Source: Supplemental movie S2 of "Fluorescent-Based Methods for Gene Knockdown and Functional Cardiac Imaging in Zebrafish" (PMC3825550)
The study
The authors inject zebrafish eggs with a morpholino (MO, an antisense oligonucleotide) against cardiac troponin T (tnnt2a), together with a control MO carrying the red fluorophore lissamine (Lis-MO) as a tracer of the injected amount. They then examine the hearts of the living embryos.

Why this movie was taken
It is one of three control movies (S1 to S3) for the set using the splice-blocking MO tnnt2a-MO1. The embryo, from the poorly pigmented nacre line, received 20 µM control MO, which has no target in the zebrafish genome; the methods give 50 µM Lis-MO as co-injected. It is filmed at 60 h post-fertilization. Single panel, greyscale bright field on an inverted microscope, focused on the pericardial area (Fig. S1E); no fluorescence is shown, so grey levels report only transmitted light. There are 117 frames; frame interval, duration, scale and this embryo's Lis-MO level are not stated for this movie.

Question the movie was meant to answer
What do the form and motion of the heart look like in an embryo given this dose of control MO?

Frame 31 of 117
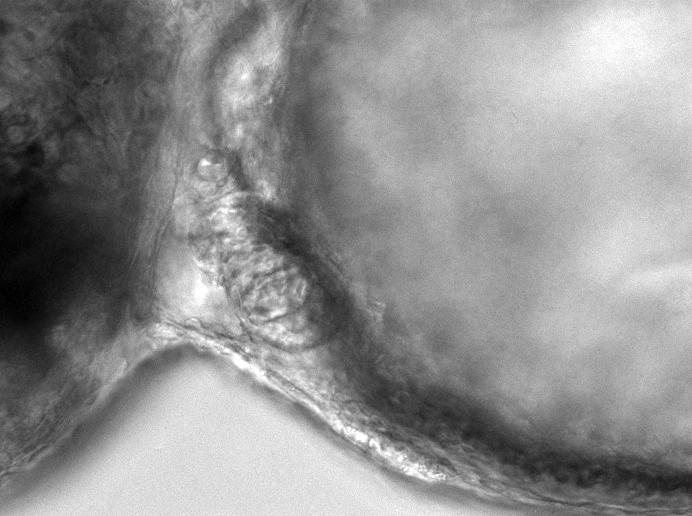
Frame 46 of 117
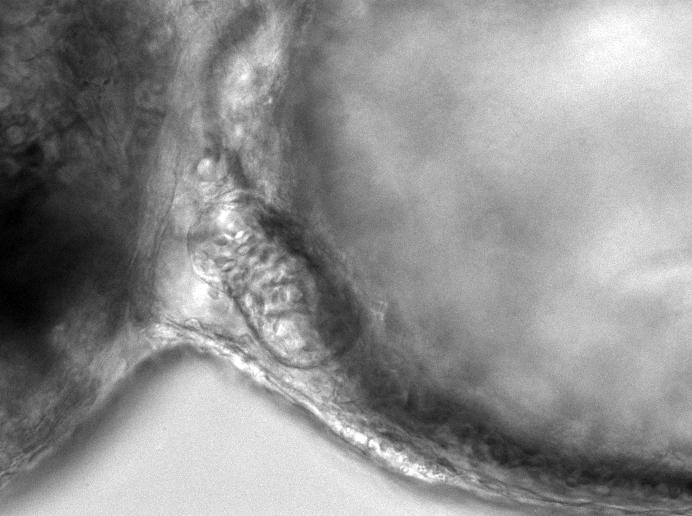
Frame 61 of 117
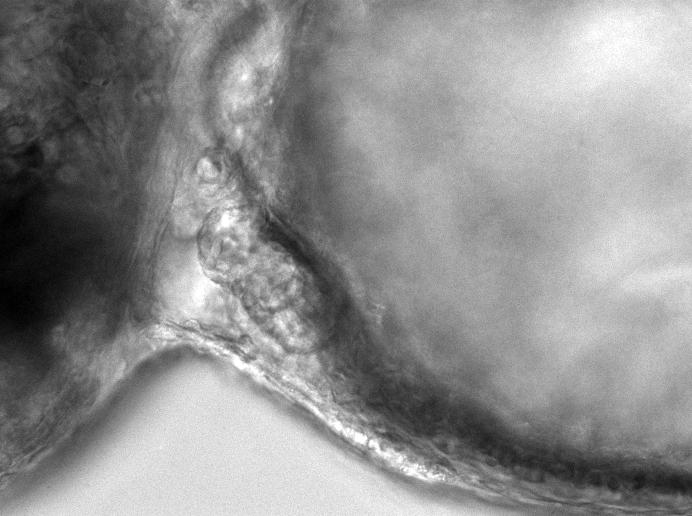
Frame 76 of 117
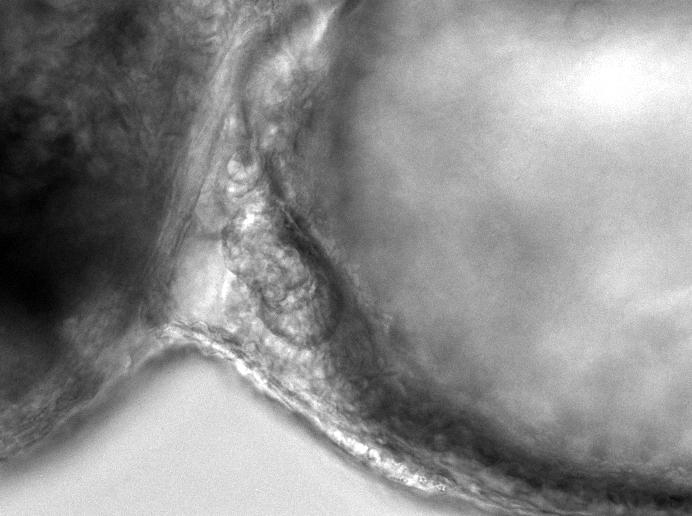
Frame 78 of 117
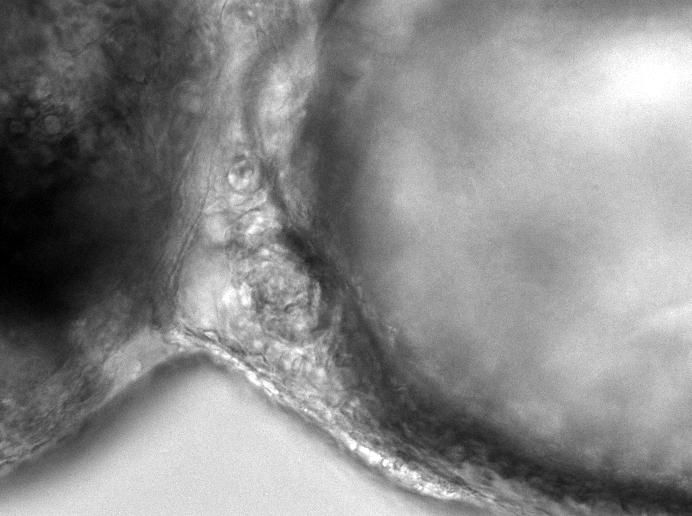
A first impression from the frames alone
Concentric streaks in the filling lobe may be blood circling in a vortex. Seen: near full stretch, curved streaks and elongated bodies form nested arcs in the belly-side lobe, most clearly at frames 20, 31, 44, 57 and 83, with a clearer zone toward the tip. They return at the same phase each beat. The notes treat the outer arc as a fixed inner boundary. Inference: some arcs may instead be blood cells smeared along a circular path as an inflow jet turns inside the blind-ended lobe, or an inflow stream seen end-on. Flow pattern matters because, in other embryos, shear on the endocardium helps shape valves. A static ring of wall or overlapping tissue would look similar, and direction cannot be followed at this frame rate.

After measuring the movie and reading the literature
Heart arcs: a repeating ring plus blood cells
The nested arcs seen when this fish embryo's heart chamber fills combine a ring that returns at the same place every beat, probably tissue seen end-on, with blood cells lined up around it, and the movie is too slow to say whether those cells circle.

Two decisive tests cannot be made with this movie: following single blood cells from frame to frame, and labelling the heart's inner tissue. What follows separates what is seen from what is inferred.

The nested arcs are real. They appear as the belly-side lobe fills, at frames 19-20, 31-33, 44-45, 57 and 83, and edges there run around the lobe centre during filling but not when it is contracted.

They have two parts. The first repeats. About six beats of 12.7 frames fall in the steady first 74 frames. Averaging frames at one phase of the beat leaves a closed ring, present in odd and even beats alike. Late in filling it is narrower while the outer wall is still wide. The ring is probably tissue in projection: the canal between the chambers, or the atrium contracting behind. Some measurements do not fit neatly. Fitted areas fall late in filling, but three early fits are small and unstable. One edge hardly moves, and agreement between beats is as high when the ring is gone. A steady flow pattern could also survive averaging.

The second part changes from beat to beat. Elongated bodies, most likely red cells, remain after the average is removed, and they too lie around the centre. Such cells may line up along a curved wall, or around a stream coming toward the viewer, without circling.

The rotation test was mixed. In late filling four overlapping rings all gave turns of 63-93 degrees in the same direction, but none was significant. Four of twelve windows passed p<0.01 before correction, and early filling gave different values. This neither shows nor excludes circulation. Models put the Reynolds number at 0.09-0.13 at this age, yet the same study reports vortices at later stages; another needed 15 or more in a smooth chamber.

In other embryos, a ring is visible by eye in three of four beating controls, and clearly narrows in one. The nearly still morphant S6 cannot be compared.

The source paper prints the same concentric cells in Fig. 2A without comment. Fig. S1E could not be opened. The nearest published work, in older larvae, finds filling flow largely out of plane. The vortex reading therefore stays open but unlikely; the likelier account is ordinary anatomy with aligned cells.

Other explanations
End-on inflow stream whose border makes the ring, no circulation: 0.2. For: filling flow largely out of plane in older larvae. Against: sharp closed outline. It may coexist with the leading reading.
Blood circulating in the lobe: 0.12. For: tangential bodies; late-filling lags of similar size in 4 of 4 overlapping rings, and 4 of 12 windows with p<0.01 uncorrected. Against: late-filling p 0.13-0.41, early lags differ, 12 windows tested; Reynolds numbers 0.09-0.13 at 50-70 hpf, laminar; a smooth model needed Re>=15, although a check reports streamline vortices at 110-120 hpf despite Re 0.23, so low Re does not exclude recirculation.
Fixed inner wall or cushion of the same lobe: 0.1. For: one edge nearly still. Against: late narrowing during expansion.
Optical or compression artefact: 0.03; the ring follows the beat in several embryos.

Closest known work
Nearest: PMC3790852 (opened, passages). Same: bright-field zebrafish ventricle, red cells as tracers, heart-phase filtering to remove the wall, filling flow largely out of plane. Differs: 3-6 dpf, 2000 frames per second, wall shear measured. Left as new: only the description of the beat-locked ring in this view at 60 hpf, which has no established meaning.
PMC3751826 (passages): 2D moving-wall model; Re 0.09-0.13 at 50-70 hpf; laminar, with vortices at 20-30 and 110-120 hpf.
PMC6463151 (passages): 2D models from 3-5 dpf; vortices only between trabeculae.
PMC9203006 (passages): very low Reynolds number; no significant vortices in trabecular grooves.
PMC2773122 (passages): endothelial ring and reversing flow at the AV canal.
PMC5946799 (passages): 3D flow at about 3 days, atrium; the search for vortex gave no match.

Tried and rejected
Free ellipse fits over all phases: unstable centre, three early phases contradict steady shrinkage. Angular correlation as proof or refutation of a vortex: mixed result, rings overlap, cells may move more than their spacing per frame. Averaging frames 76-117: registration failed in several panels; late arcs rest on single frames such as 83. Alignment as proof of circulation: it carries no direction. Repeating the residual test in S3, S7 and S9 was not done within the call budget.

